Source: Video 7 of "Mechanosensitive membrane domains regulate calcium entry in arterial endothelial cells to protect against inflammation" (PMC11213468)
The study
The authors grow human aortic endothelial cells (HAECs) as monolayers in flow chambers, expose them to steady laminar flow, and study cell shape, the plasma membrane, calcium signalling and inflammation.

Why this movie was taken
It follows one field of cells from the start of flow to 48 h under high shear stress (20 dynes/cm2). No drug is mentioned for this movie. The cells express the calcium reporter GCaMP (green, brighter when intracellular free calcium rises); brightness may also differ between cells because of how much reporter they carry. It is a single-panel widefield fluorescence view. A 10 min recording was made every hour; the paper's calcium imaging was generally at one image every 3 s. The movie may show only some of the hourly recordings. The clock at top right gives hours of flow (0h to 48h), and the arrow at the bottom shows flow from left to right. The white triangle at top left is not explained. No scale bar is visible.

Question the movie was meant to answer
What do the cells and their calcium signal do over 48 h of flow, and when and where within cells does the signal change?

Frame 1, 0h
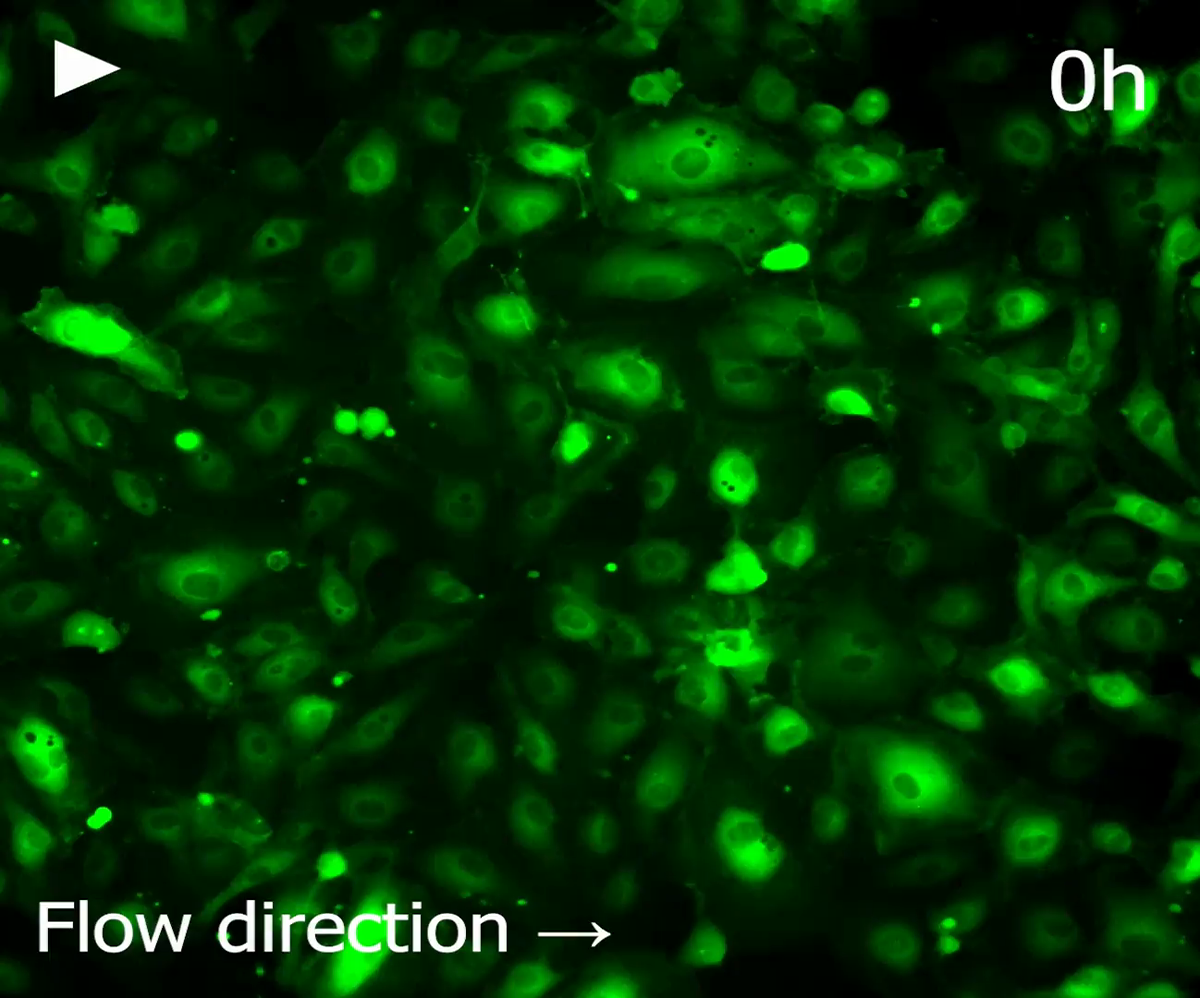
Human aortic endothelial cells form the inner lining of the aorta, where blood drags on their upper surface. In other work, they sense this shear through the plasma membrane, the glycocalyx, ion channels such as Piezo1 and P2X4 (the latter opened by released ATP), and junctional complexes containing PECAM-1 and VE-cadherin. Calcium entering from outside or released from the ER then drives nitric oxide production and cytoskeletal remodelling. Under sustained laminar flow, such cells typically elongate along the stream and become less inflammatory. This experiment asks how shape and calcium change together over 48 h at 20 dynes/cm2, and where in each cell calcium rises.

At 0h the layer has no common axis: most cells are rounded, polygonal or short spindles pointing in various directions, as expected without a history of directional flow. GCaMP fills the cytoplasm and leaves many nuclei as darker ovals, so the reporter appears largely excluded from them. Its brightness varies greatly between neighbours, but one frame cannot separate high calcium from high expression or a thicker cell body. No cell shows a clear calcium hotspot at one end. Some very bright, compact or round cells, a few with thin trailing processes, are probably stressed, dying or poorly attached.

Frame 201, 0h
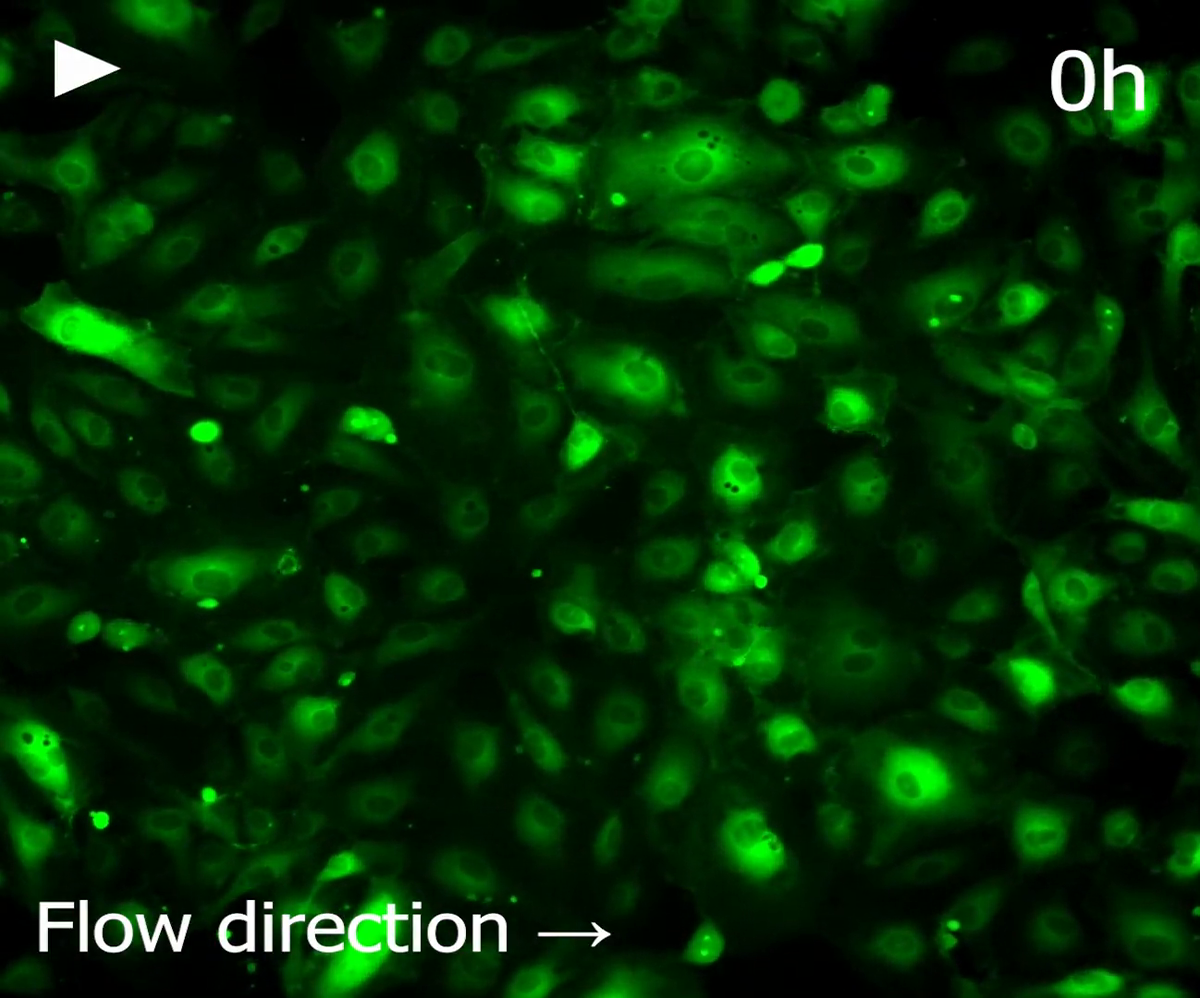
The endothelial layer is still settling, with no common axis, and one cell fires a calcium wave. About 5.4 min into the recording a spindle beside the very bright upstream cell lights up, its upstream half first and its whole body about 12 s later, to nearly three times its resting GCaMP signal. It is back to rest within about 36 s without changing shape. Such a spread fits calcium-induced ER release, though the trigger is not visible. Brief flashes also appear in two neighbouring downstream-side cells: one at the tip of a spindle lying across the flow, one at the margin of its neighbour. Signals are therefore not yet tied to downstream ends.

In the upper part of the layer, a compact bright cell becomes two-lobed, then two bodies that move apart, still joined by a thin bridge. This looks like cytokinesis, although fragmentation is possible. Several other compact, bright cells flatten and dim, probably by respreading, so thinning alone could lower their signal. My earlier reading of bright, round cells as mostly stressed or dying was too narrow.

The layer's mean signal drifts down by about a tenth, so no layer-wide calcium rise occurs.

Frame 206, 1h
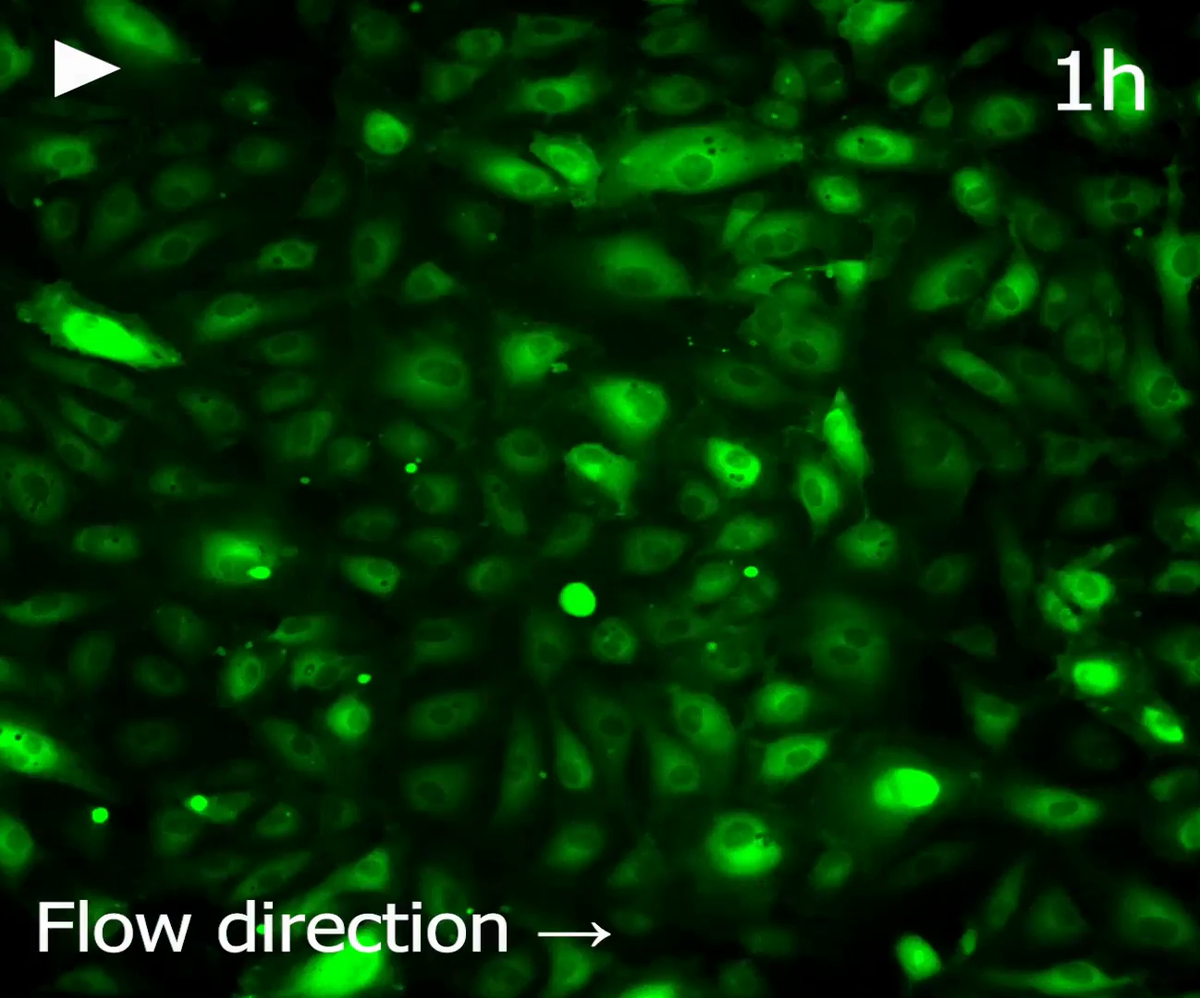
After about an hour of flow, the endothelial cells are migrating and remodelling individually, without a shared axis. One rounded, bright cell in the right half has probably stretched into a spindle across the flow, while a rounder cell near the lower right now lies along it. Actin turnover and adhesion renewal probably allow these changes. Shear-guided alignment usually takes many more hours in other endothelial cultures.

At the presumed division site, two separated, flatter bodies with irregular edges lie about where the twin cells were. This modestly favours cytokinesis followed by respreading over fragmentation, though the gap between recordings leaves their identity uncertain. A new round, very bright cell mid-layer could be entering mitosis or detaching.

GCaMP remains uneven between cells, with no general brightening. In one large, bright cell, the signal concentrates downstream of the nucleus, but it was already lopsided at 0h, so thick perinuclear cytoplasm is as plausible as local calcium entry.

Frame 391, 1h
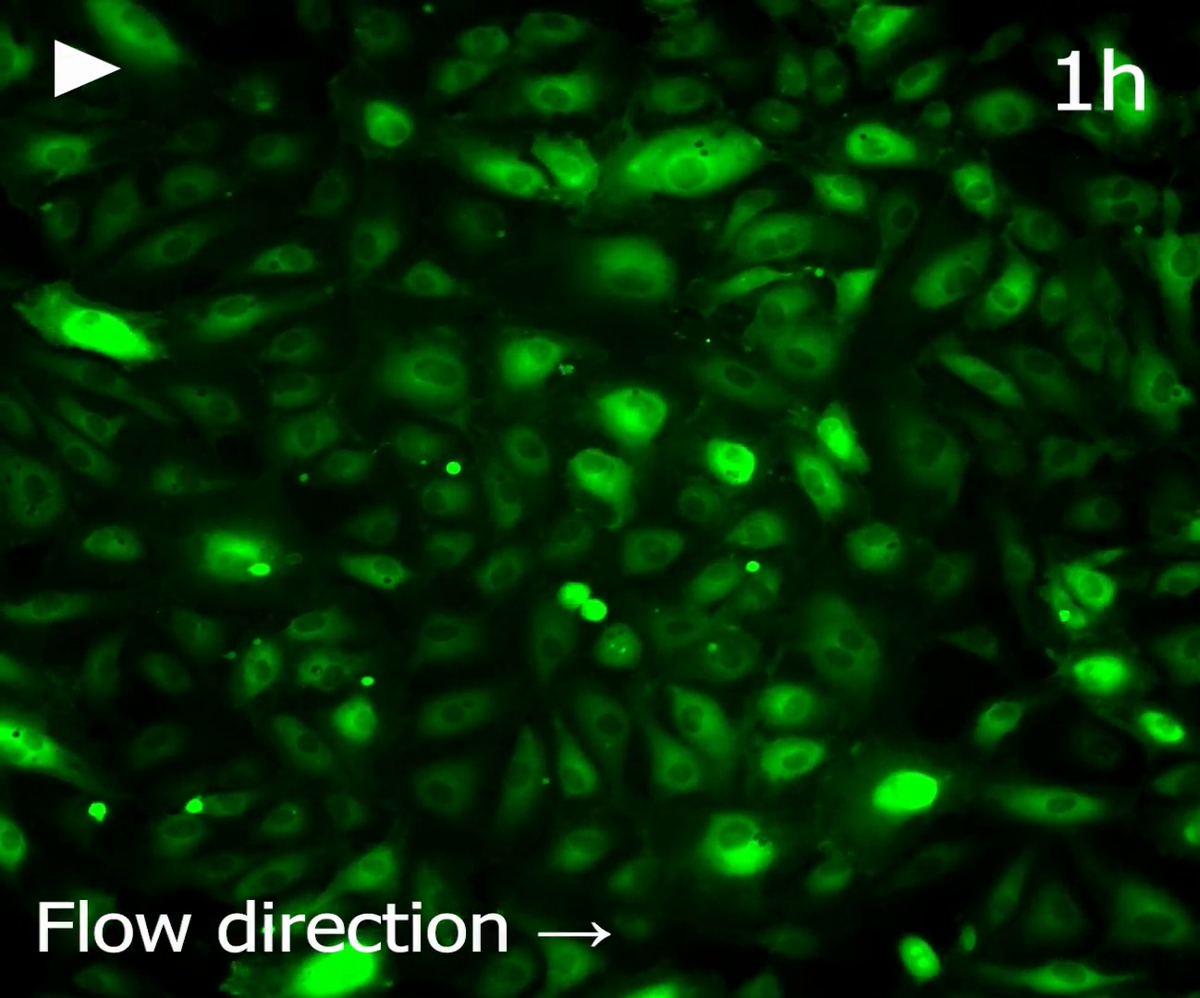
The endothelial layer is still proliferating under flow. The round, bright mid-layer cell lengthens obliquely to the stream, pinches at its middle and becomes two nearly equal round bodies that stay touching. This settles my earlier doubt in favour of mitosis over detachment. An actomyosin ring probably closes the furrow. The daughters have not yet respread, so their strong GCaMP signal may reflect thickness.

The spindle beside the very bright upstream cell, probably the one that fired at 0h, signals again. At about 3.6 min calcium rises from its upstream end through the whole body within about 12 s, to roughly two and a half times rest; at about 7.4 min a weaker rise stays mainly in its upstream part. Its shape hardly changes, so this is a real calcium transient rather than thickening. ER release probably carries the whole-cell wave.

Nearby cells reshape without aligning. The large elongated cell in the upper layer and the very bright upstream cell both withdraw their downstream ends while their upstream edges stay roughly in place. Adhesion release and actomyosin contraction could cause this, though ordinary migration is equally possible. These retracting ends show no clear flash, and the layer does not brighten together.

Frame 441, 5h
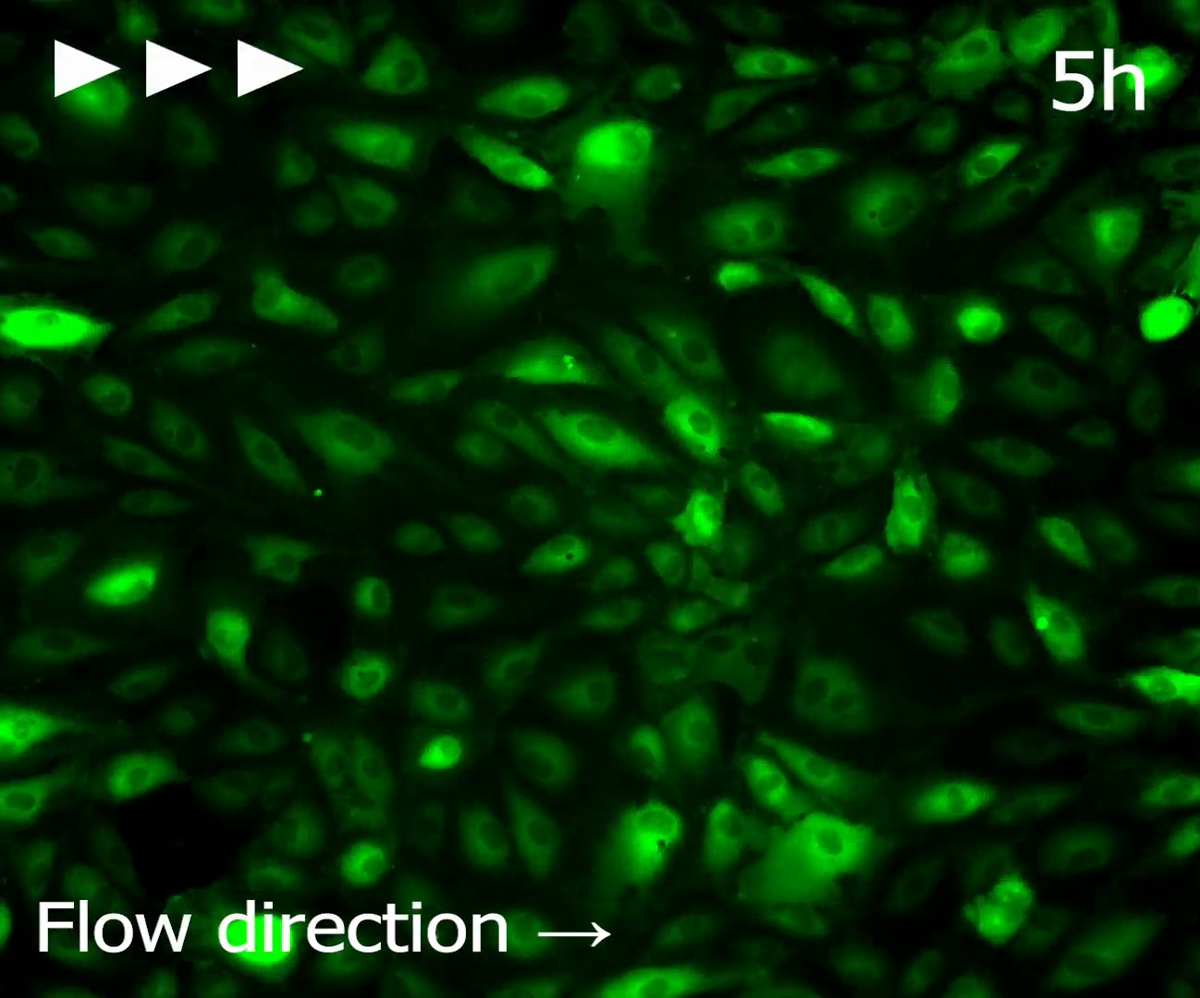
Several endothelial cells appear to be migrating against the stream. The blurred, broad cell of the upper layer and the very bright upstream cell both shift upstream by about a cell length, while some neighbours hardly move, so stage drift alone cannot explain it. Upstream migration at high shear has been reported in other endothelial cultures.

Other cells remodel strongly: the large upper cell finishes retracting into a compact, bright body by 2h, then dims as it sends out a thin lamella across the flow. The bright cell near the lower right fans out upstream. More cells are now spindles, mainly along or oblique to flow, so alignment may be beginning. A dark area opens in the lower upstream layer, either a gap or poorly expressing cells.

GCaMP brightens at the downstream end of a small spindle at 2h and of the broad migrating cell at 4h, lasting minutes. Local calcium entry is plausible, but a thickened, retracting rear could look the same.

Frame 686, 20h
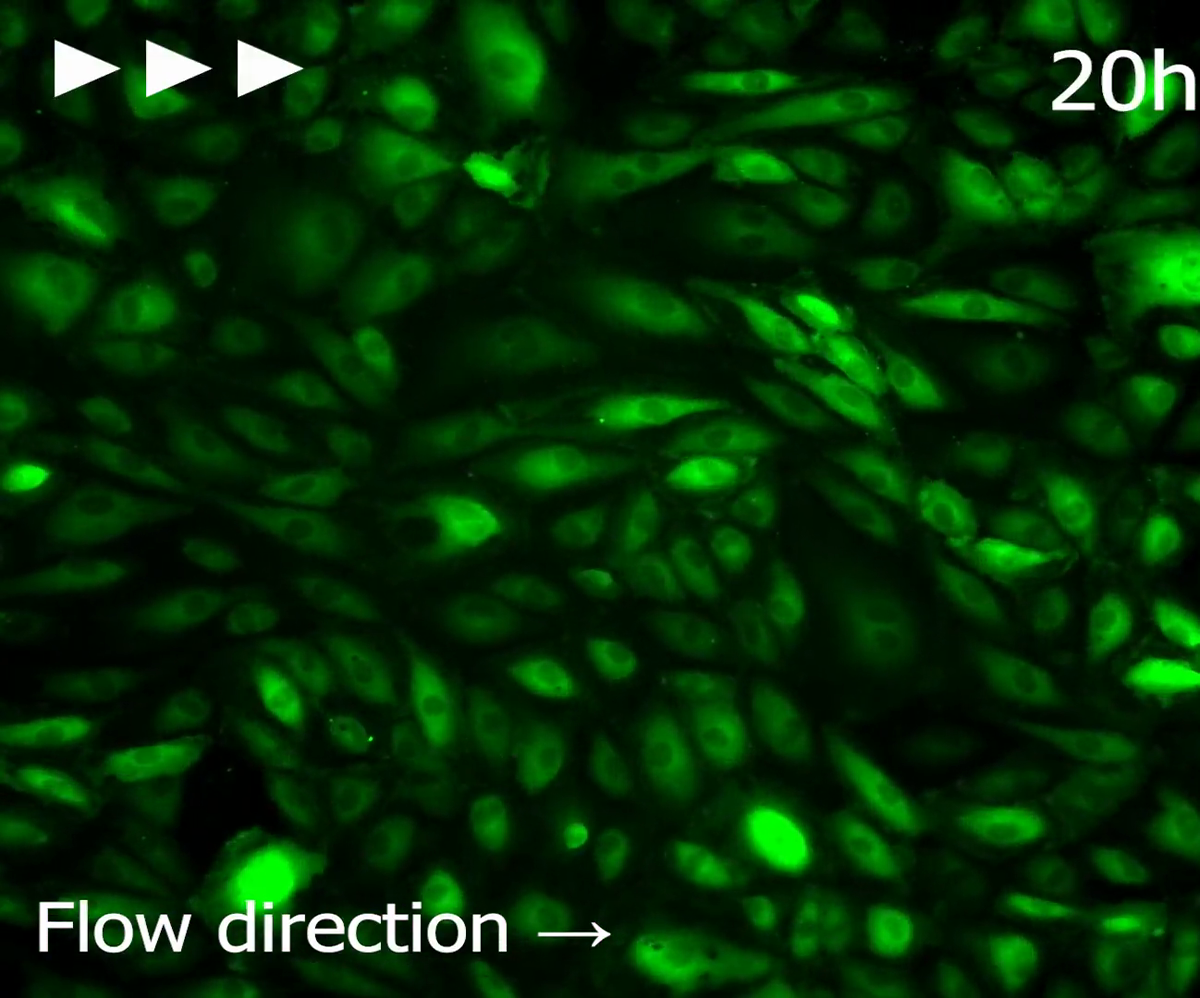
The endothelial layer first loses its early streamwise bias, then begins to align in patches. The share of the layer lying within 30° of the flow falls from about 60% at 5h to under 50% at 11–12h, when many cells are oval or stand across the stream, and recovers to about 65% by 20h. The early bias may be a passing response, with lasting alignment needing a slower rebuilding of actin bundles and junctions. By 20h many mid-layer cells are slender spindles, and a group of small oval cells on the downstream side has packed into a parallel, oblique bundle. Many lower cells remain oval or cross the flow.

Upstream migration continues: the broad pale cell and the large upper cell both move against the stream. The dark area changes in size but persists.

At 6h a small oval cell in the upper downstream half brightens throughout and recovers within the recording without reshaping, so probably a whole-cell calcium transient. The large fan-shaped cell becomes a spindle by 15h, then a compact, very bright oval, perhaps entering mitosis. One upstream-moving cell is brightest downstream, but uneven thickness or overlap is equally plausible. There is no layer-wide GCaMP rise.

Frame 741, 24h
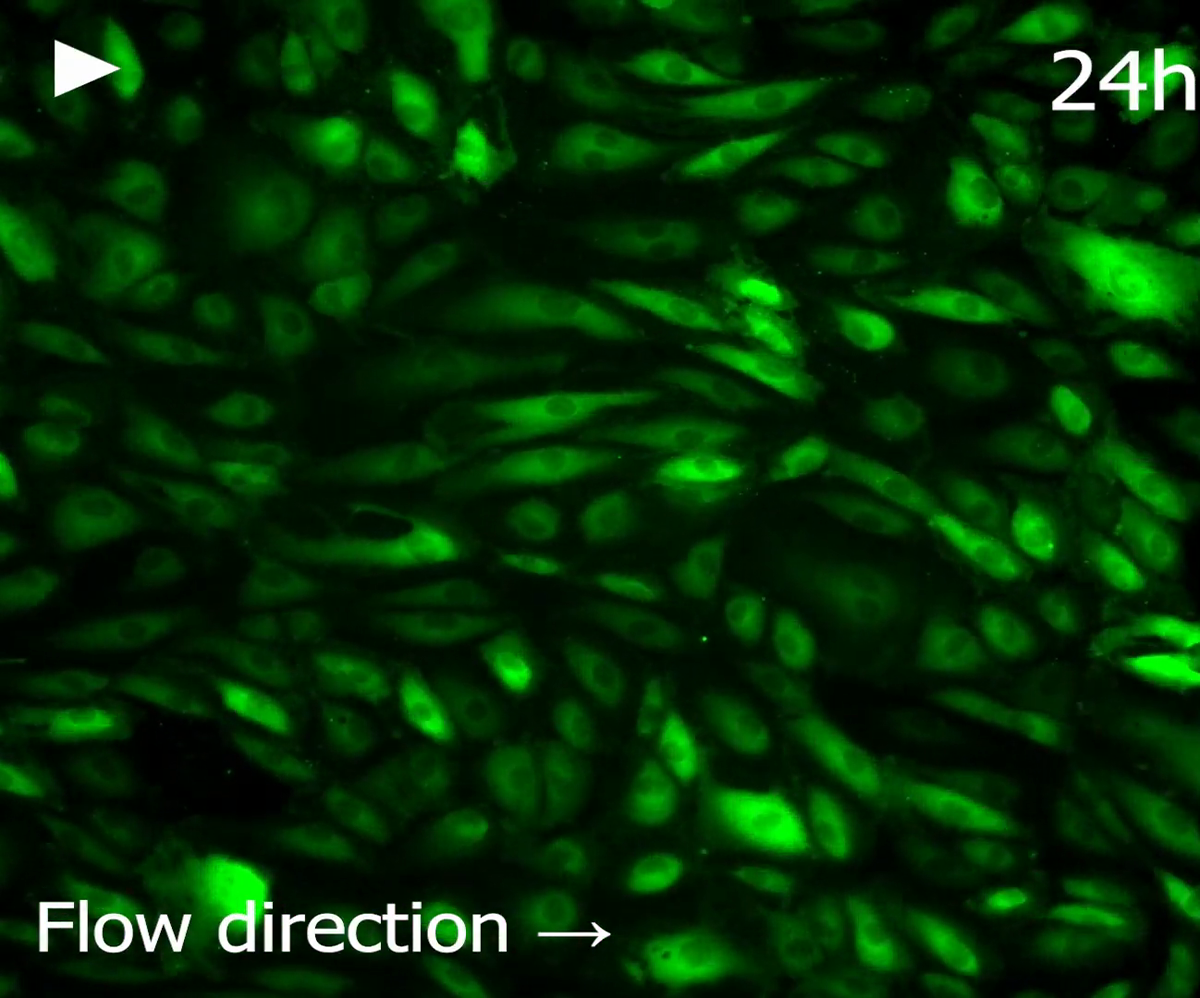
The endothelial layer is becoming more aligned, and its cells reach this state by sliding past one another. In the middle, more cells are long spindles along the stream. One bright spindle there advances upstream by about a cell length, while the bright cell just downstream barely moves, so stage drift cannot explain it. Junctions probably remodel continually to allow such slippage. Many lower cells remain oval or oblique.

The cell with the dark notch stretches far upstream around an enlarging dark slit, while its bright downstream end follows only slightly. This fits a front extending ahead of an anchored rear. The rear-high GCaMP persists across hours, so it could be sustained calcium or simply thicker cytoplasm; the slit may be an overlying non-expressing cell.

The large bright oval that I thought might enter mitosis instead spreads again and regains a visible nucleus, with no division seen. In the oblique bundle, one cell frays at its margin by 22h, then becomes compact and very bright, perhaps ruffling or dying. The dark area persists and no longer narrows.

